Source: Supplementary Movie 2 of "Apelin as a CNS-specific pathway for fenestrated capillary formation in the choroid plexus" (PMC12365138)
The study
The authors use mutants, transgenic reporters and live confocal imaging in zebrafish to test what signalling by the secreted peptide Apelin does in brain vessel development. They compare vessels of the choroid plexus, which have pores (fenestrated), with neighbouring blood-brain-barrier vessels.

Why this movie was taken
It follows endothelial cells in the brain of a living apln (Apelin ligand) mutant larva; a separate movie shows a wildtype larva. Tg(kdrl:Hsa.HRAS-mCherry) marks endothelial cell membranes and so outlines vessels (appears grey/white); Tg(fli1a:nEGFP) marks endothelial nuclei (appears green). The colour assignment is inferred from the reporters. Single panel, confocal time-lapse, 45 to 67 hours post fertilization. The printed clock starts at 0 and ends at about 22 h 22 min; 63 frames, so roughly 22 min apart if evenly spaced. Scale bar 50 µm. Orientation is not stated for this movie and no vessels are labelled in the frames.

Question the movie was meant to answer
How do endothelial cells and vessels in this brain region behave over this period in a larva without functional apln?

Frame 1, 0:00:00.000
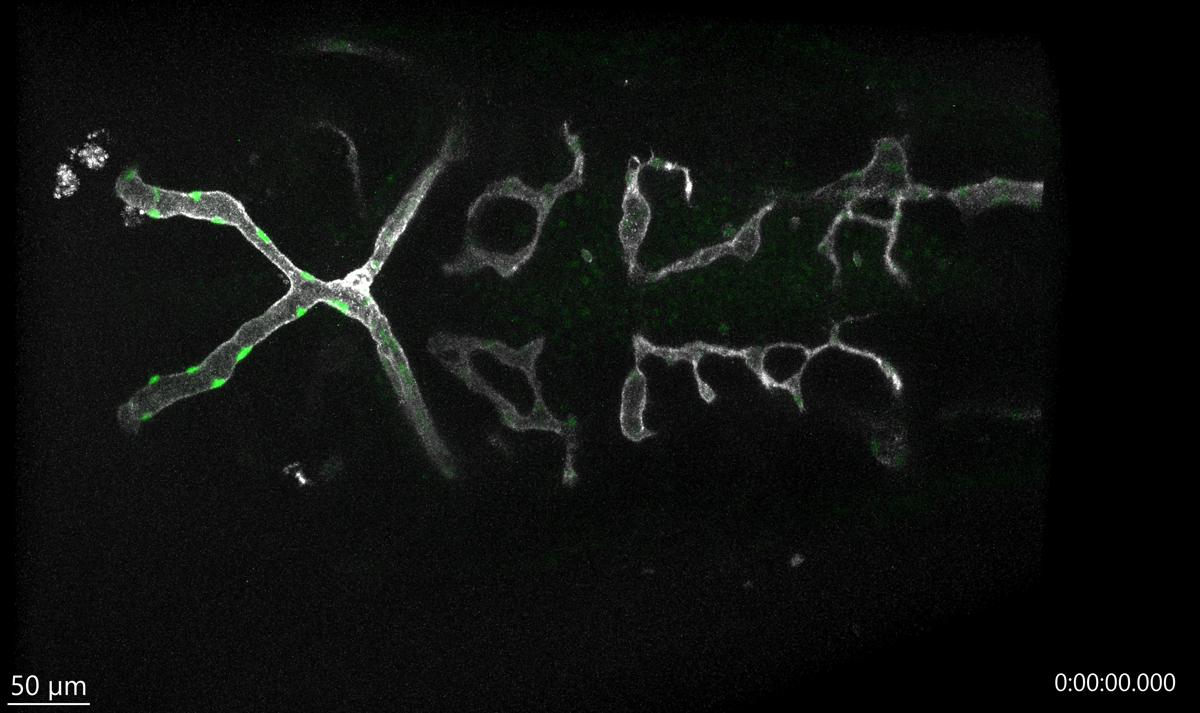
Endothelial cells are building the vessel network over the midbrain and hindbrain of a living larval zebrafish, seen from above with near-symmetrical halves. Brain vessels normally expand by sprouting: tip cells migrate, followers keep contact, then sprouts fuse and open lumens for blood. In other work, vessels entering brain tissue need Wnt signalling, whereas choroid plexus vessels rely on VEGFs and acquire pores (PMC10229134). Apelin is a secreted ligand for Aplnr receptors, and zebrafish trunk vessels need it to sprout properly (PMC7567607).

At 45 hpf, large vessels have formed despite the apln mutation. Four broad tubes meet at the midline in an X. By position these are probably the two mesencephalic veins (MsVs) in front and the two middle cerebral veins (MCeVs) behind, near the midbrain-hindbrain boundary. From this junction the dorsal longitudinal vein (DLV), a fenestrated vessel of the hindbrain choroid plexus, normally sprouts backward (PMC13078597). In this study's wildtype larva a DLV sprout already reaches about 60 µm behind the MCeV axis at this time; here the junction's rear wall carries none. Dense HRAS-mCherry at the base of one MCeV suggests folded or crowded membranes. Over the hindbrain, thinner vessels form loops and apparent blind ends, though ends may simply leave the imaged depth. One frame cannot tell whether the DLV is late or missing.

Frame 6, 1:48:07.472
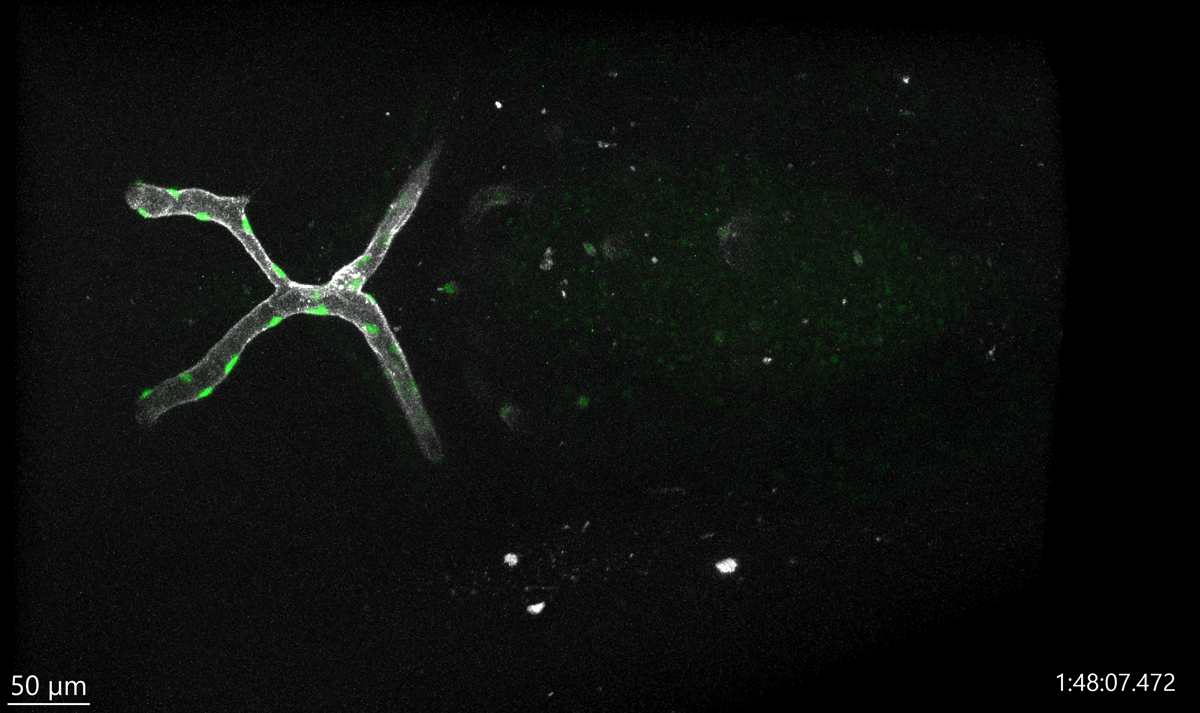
The apln mutant endothelium sends no DLV sprout backward from the junction during these 108 minutes; the rear wall stays smooth, whereas the wildtype sprout has a nucleus near its tip and reaches roughly 70 µm by now. The X itself keeps its connections and open calibre, so cells here can hold a stable junction. Nuclei change position along the walls, which fits endothelial cells shifting within an intact tube, although 22-minute sampling makes individual identities uncertain. At the bend of one MsV, the smooth wall has become a pointed corner with a nucleus close by, possibly an early sprout.

The thinner hindbrain vessels have probably not regressed. Both sides fade progressively into dim, blunt profiles within about 90 minutes, without visible retraction into neighbours or fragmentation, and the wildtype larva's hindbrain vessels fade in the same way. Tissue growth, tilt or drift has more likely carried them out of the imaged depth. Their earlier blind ends are therefore weak evidence for unfinished angiogenesis, and their loss says nothing about Apelin. The junction stays in view, so a sprout leaving it should still be visible.

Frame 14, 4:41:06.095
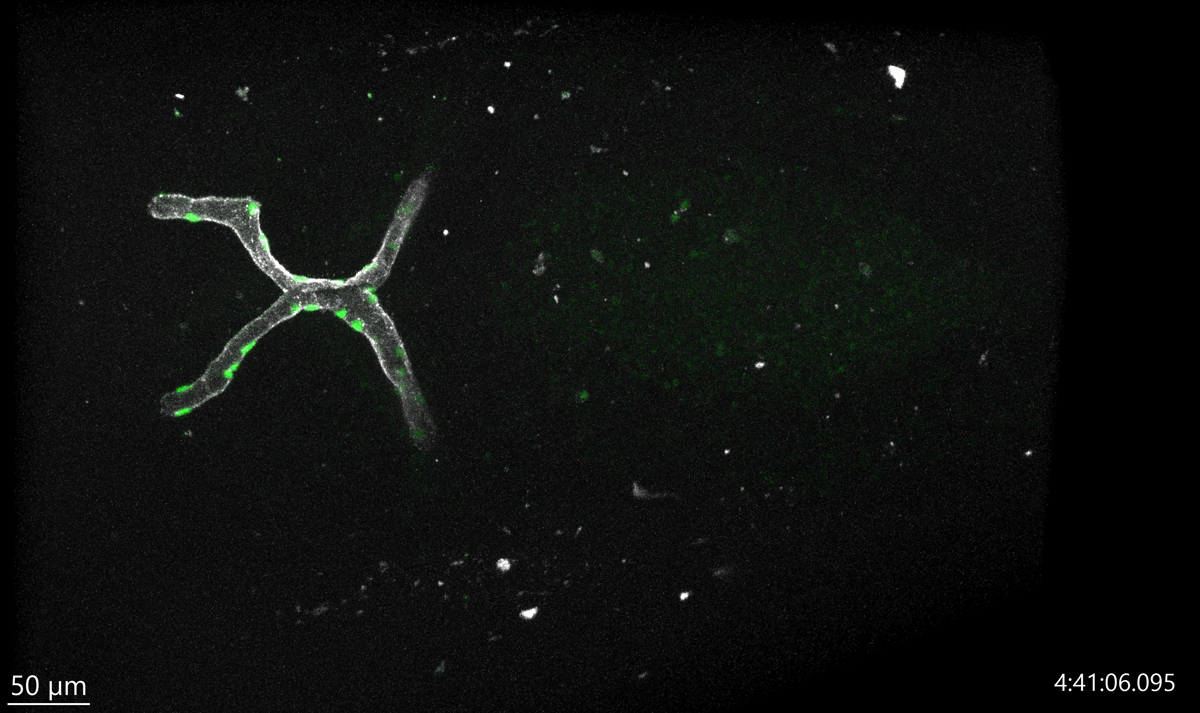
The apln mutant endothelium remodels its existing junction over these three hours and still builds no DLV. At the same age the wildtype DLV carries several nuclei and reaches about 120 µm behind the MCeV axis, so the contrast is now large. The crowded membrane at the base of the bent-side MCeV condenses into a rounded bulge, still present at 2:53, then within one 22-minute interval gives way to a smooth wall, and that MCeV now opens broadly into the junction. Endothelial cells have probably rearranged their contacts and spread surplus membrane; a shape change in a single cell is another possibility.

The narrow part of the bent MsV widens from roughly 10 to 13 µm, while the opposite MsV looks slimmer. Shifting blood flow could drive both changes, but flow is not visible. More nuclei now lie along one wall of the junction, which fits migration, though division between frames cannot be excluded.

The pointed corner on the bent MsV persists and a nucleus moves into it, yet its fine protrusions do not lengthen lastingly. It is at most a stalled or exploratory sprout, and a nucleated corner also forms on a wildtype MsV, so it need not reflect Apelin loss.

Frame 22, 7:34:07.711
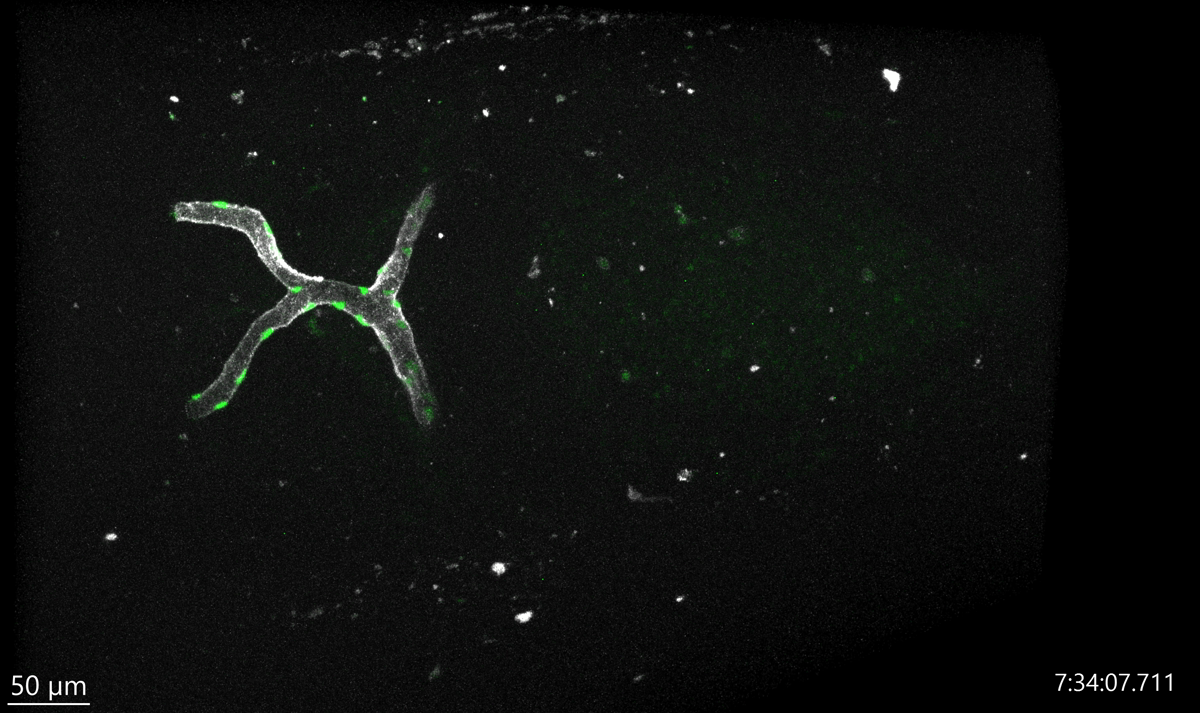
The apln mutant endothelium keeps reshaping connected tubes, and its cells remain motile, yet none leave the junction backward. A nucleus leaves the pointed corner within the first hour and ends up roughly 20 µm farther along the outer wall, away from the crossing, assuming it is the same cell. The corner stays angular until about 6:29, then rounds into a smooth bend. It was therefore no lasting sprout: it may have been an exploratory protrusion that withdrew, or wall distortion around a moving or rearranging cell.

At the crossing, dense HRAS-mCherry along one wall pulls back toward the bent arm, leaving a thinner wall. The midline segment slims overall from about 27 to 21 µm while the distance between its walls stays near 15 µm, and it lengthens from about 59 to 65 µm. A nucleus shifts along this wall to the opposite end. Overlapping cells probably slid apart as the segment stretched, rather than the lumen widening, though tissue growth or tilt could contribute.

Apln is evidently not needed for all endothelial movement here. Sprouting differs sharply: the wildtype DLV now reaches about 125 µm and its tip forks, while this larva shows no DLV at all.

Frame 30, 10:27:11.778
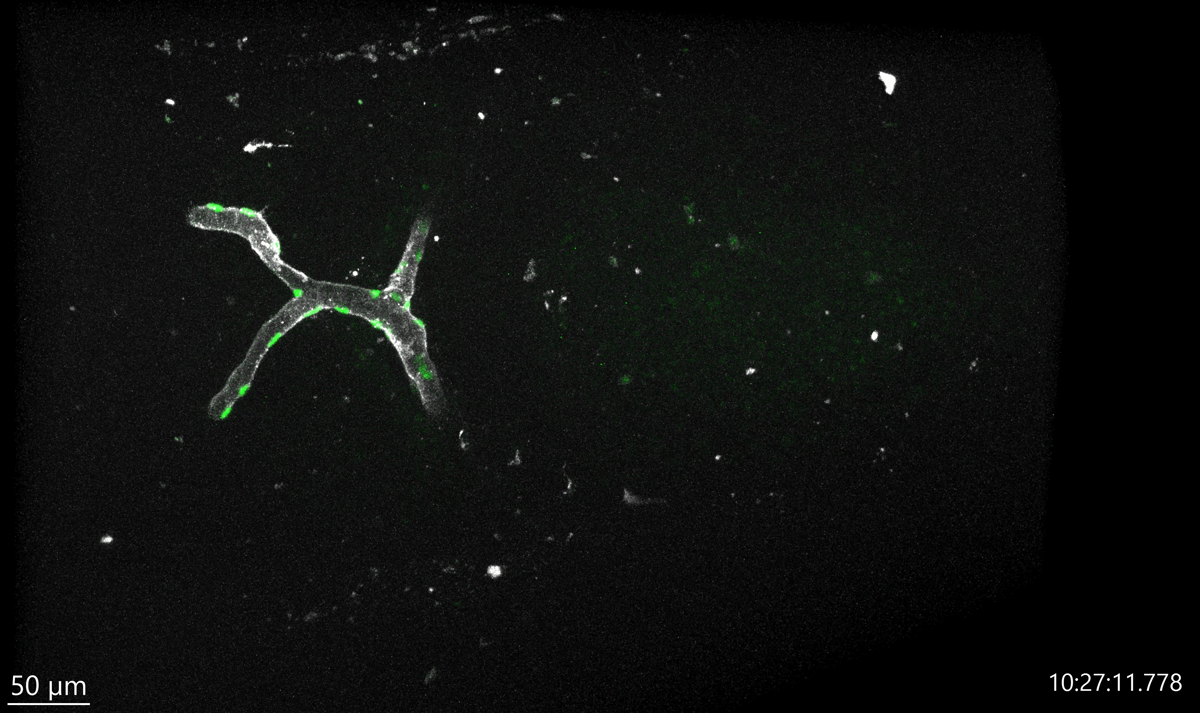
The apln mutant endothelium redistributes calibre among its connected tubes. The midline segment holds its width at about 21 to 23 µm and continues openly into the two arms opposite the bend, while the two bent-side arms narrow where they enter it. The bent MsV narrows first, from about 7:55, its base going from roughly 15 to 12 µm and reversing its earlier widening. The bent-side MCeV then crowds its membranes at its base around 9:00 to 9:22 and slims. Flow may favour the broad route and let cells in the narrowing arms draw together, a possible prelude to pruning. However, both arms remain attached, flow is unseen, and tissue tilt could contribute.

As membrane withdraws from the midline wall, a bright HRAS-mCherry spot is left just outside it, probably a retraction remnant or shed fragment. At the bend, two nuclei become distinct and the corner sharpens again with a short spike, so cells there still probe.

No vessel grows over the hindbrain. In other work the DLV meets the paired posterior cerebral veins (PCeVs) around 54 hpf (PMC7840183), an age passed here at about 9:00. In the wildtype the forked DLV reaches about 140 µm by 10:27, and probable PCeV sprouts have appeared on both sides; here neither is visible.

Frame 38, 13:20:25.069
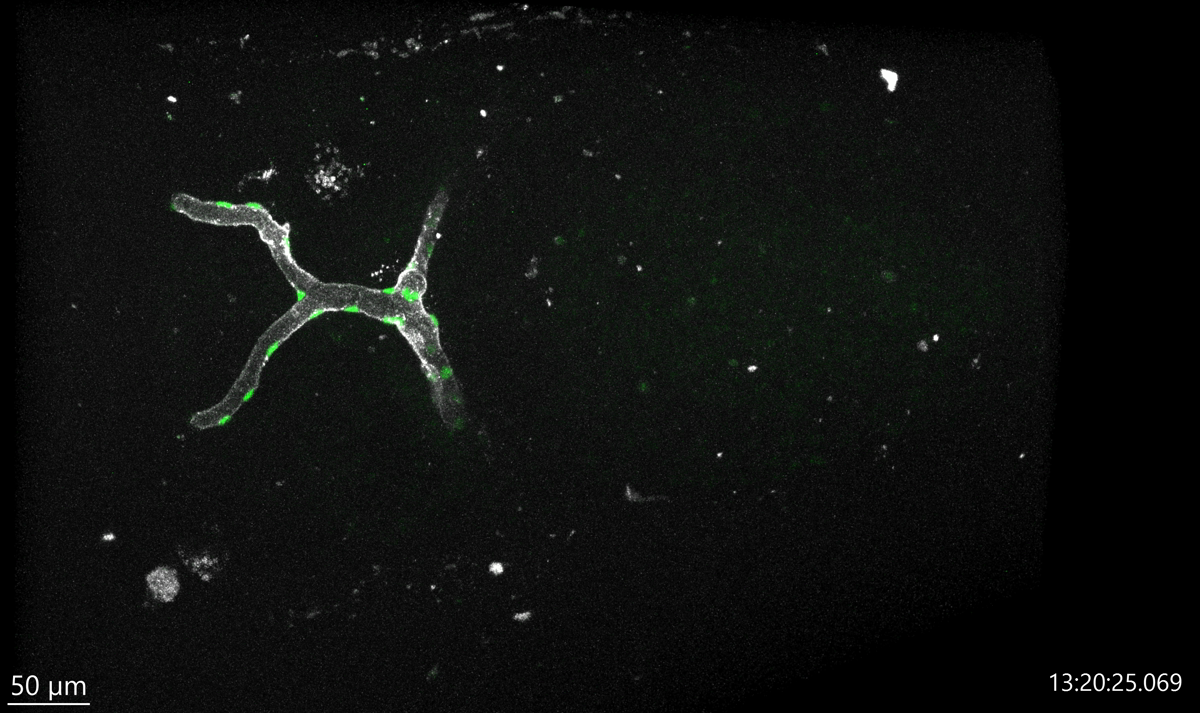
The apln mutant endothelium reopens the bent MsV. Its base still looks pinched until about 12:15, at roughly 11 to 12 µm, then widens to about 14 µm by 13:20, so pruning no longer fits this arm; calibre here is reversible, perhaps following unseen flow.

At the base of the bent-side MCeV, the crowded membrane resolves by 11:32 into a rounded profile, roughly 15 µm wide, with an HRAS-mCherry-rich rim, and it persists with nuclei clustered beside it. It could be a tube turning through depth, folded membrane, or an endothelial outpouching; transient membrane spheres called kugeln occur on zebrafish cerebral vessels (PMC10110397). It sits close to where a DLV would leave, but it does not extend.

The arms' visible ends reach farther from the crossing, probably through tissue growth or shifting depth. The bright spot outside the midline wall becomes several small ones, supporting membrane fragmentation. Short projections persist at the bend, yet no branch has formed.

The hindbrain surface stays free of DLV and PCeV sprouts. In the wildtype, the forked DLV and one PCeV already exchange fine processes across the gap between them at 13:20.

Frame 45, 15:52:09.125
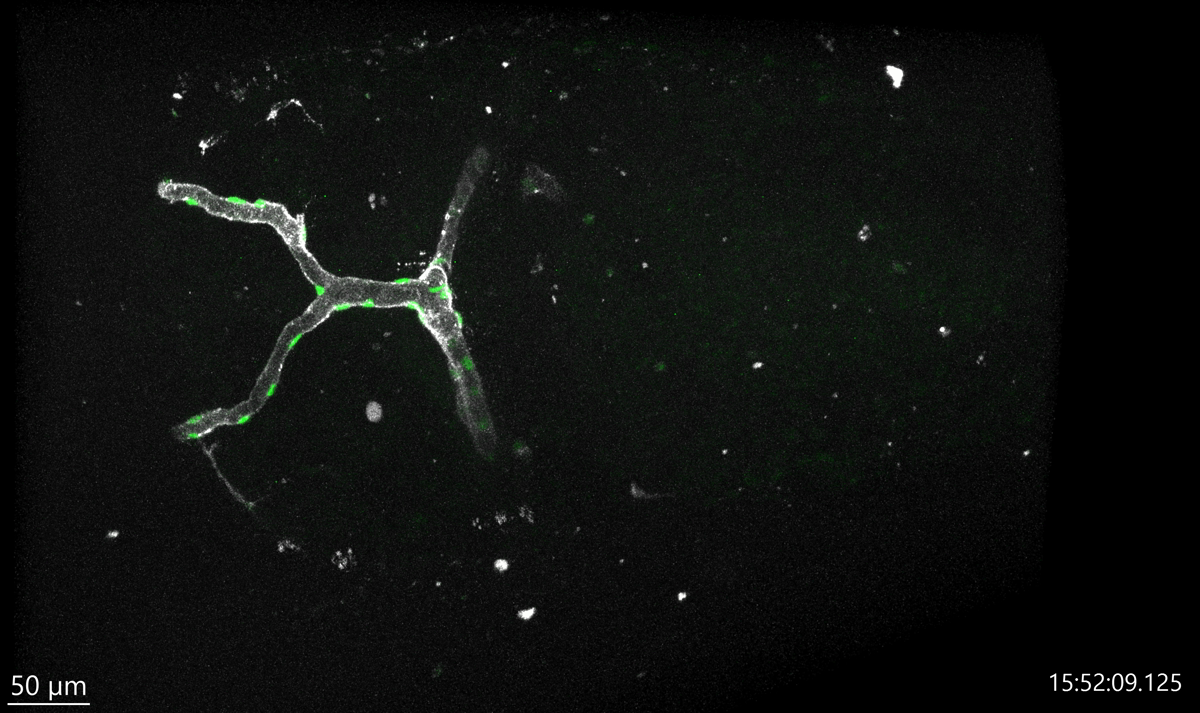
The apln mutant endothelium keeps its X-shaped junction and exposes more of each arm, while remodelling at the crossing slows. The two MCeVs now show roughly 20 µm more length, dimming distally. Extra nuclei appear near one MsV's visible end from about 14:03. Tissue growth or tilt bringing existing vessel into the imaged depth would explain both; migration could also add nuclei, but no sprouting end is evident.

The rounded profile shrinks modestly into a dome still capped by bright HRAS-mCherry, with nuclei beside it. This favours folded wall or a turning tube over a freestanding membrane sphere, without settling it. At the bend, the spike lengthens briefly around 15:30, then is blunt again: still probing, not branching.

A thin strand about 45 to 50 µm long, with no clear nucleus, appears beyond one MsV's end at 15:30 and is clearer by 15:52. Such rapid appearance is fast for sprouting, so an existing process entering view is likelier. Endothelial processes also come into view beside both MsVs in the wildtype from about 14:00, so it is probably a normal vessel of this region.

Behind the junction there is still no DLV, whereas the wildtype DLV is joined to one PCeV by a nucleated bridge at 15:52.

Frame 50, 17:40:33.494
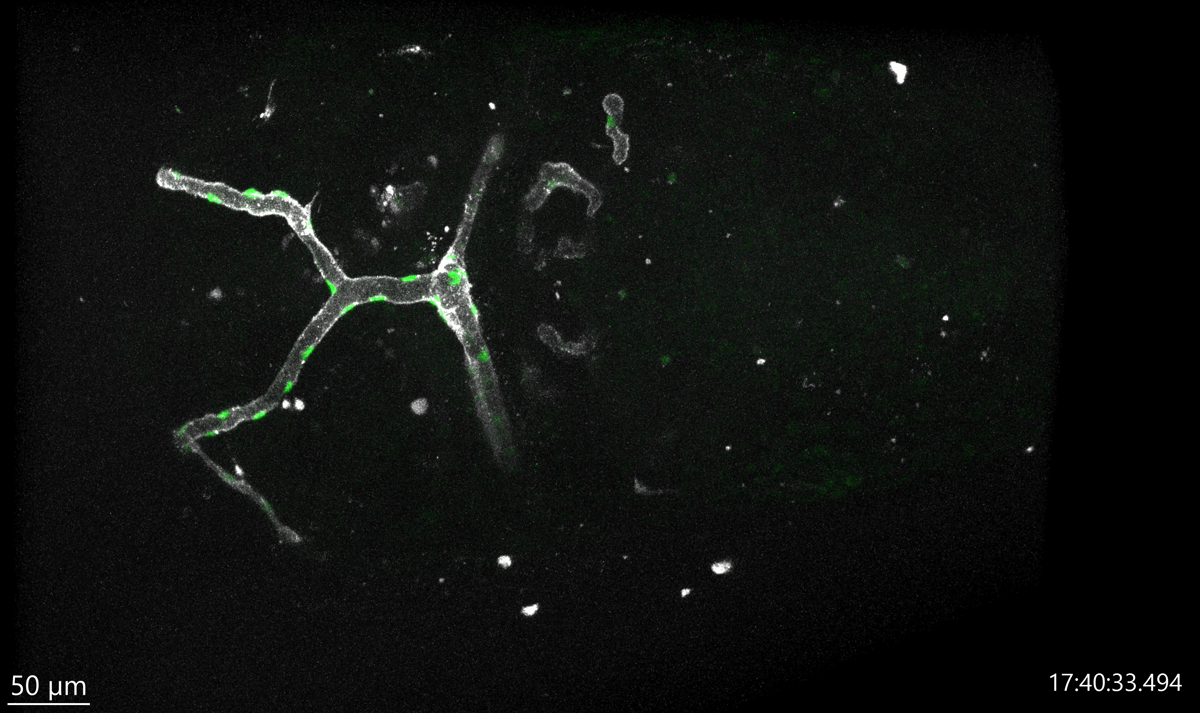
The apln mutant brain still holds hindbrain vessels behind the X, and several now return to view. Faint arcs and a short nucleated segment emerge, mostly after 16:57, in several places at once and without sprouts leading from the X. Rising tissue or tilt bringing existing vessels into the imaged depth explains this better than rapid angiogenesis, supporting the view that the lost vessels had not regressed.

No DLV appears even as this deeper tissue comes back, so poor depth is an unlikely reason for its absence. In the wildtype both PCeVs are linked to the DLV by 17:40.

The strand beyond one MsV's end shows nuclei from 16:35, so it is a cellular endothelial process, probably a slender vessel. Its forked near end looks separate from the MsV until 16:57, then one prong is continuous with it by 17:18; fusion is possible, but an existing link entering view is as likely.

At the crossing, the dome's membranes crowd into a bright mass at 16:57, then show a broad rounded outline with nuclei by 17:18, consistent with folded wall spreading or turning in depth. At the bend, a fine spike reaches roughly 10 µm, still without a nucleus or lumen.

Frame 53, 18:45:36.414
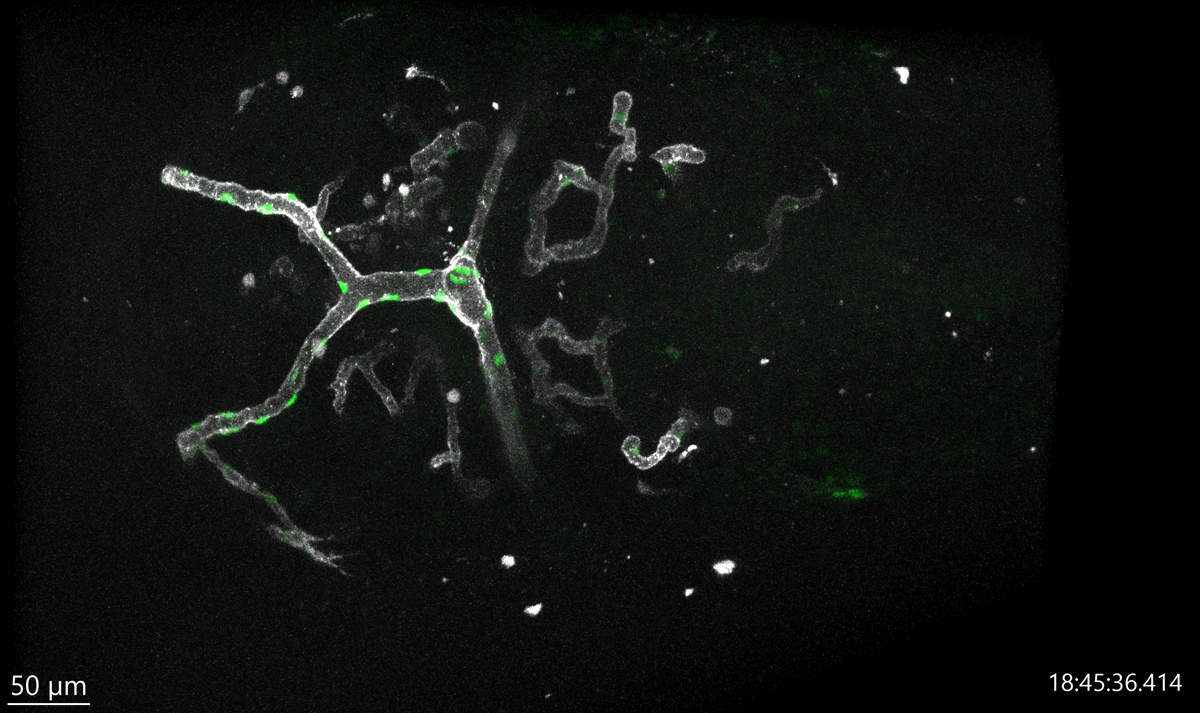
The apln mutant brain proves to keep a widespread network outside the X. Two roughly mirror-image hindbrain loops complete themselves on either side of the midline, where loops also lay at the start, and midbrain vessels between the arms emerge on both sides, mostly by 18:23. Such synchronous filling-in, without sprouts leading from the X, again favours existing vessels entering the imaged depth over angiogenesis. Between the two loops the midline directly behind the junction stays empty, exactly where a DLV should run.

Sprouting is now plausible in two other places. The slender vessel's far end fans into several fine, HRAS-mCherry-positive processes over 18:02 to 18:45, resembling tip-cell filopodia. At the bend, the spike gives way to a wider, curved process roughly 25 to 30 µm long with paired edges and no clear nucleus. It is the first branch-like structure there, and the wildtype also grows a branch from an MsV at a comparable bend. MsV sprouting therefore seems to survive apln loss, though depth change could also reveal the process.

At the crossing, a compact nucleus gives way to two curved, parallel nuclei within a rounded membrane profile. Cell division would fit, although two nuclei separating in a tube that turns through depth could look the same.

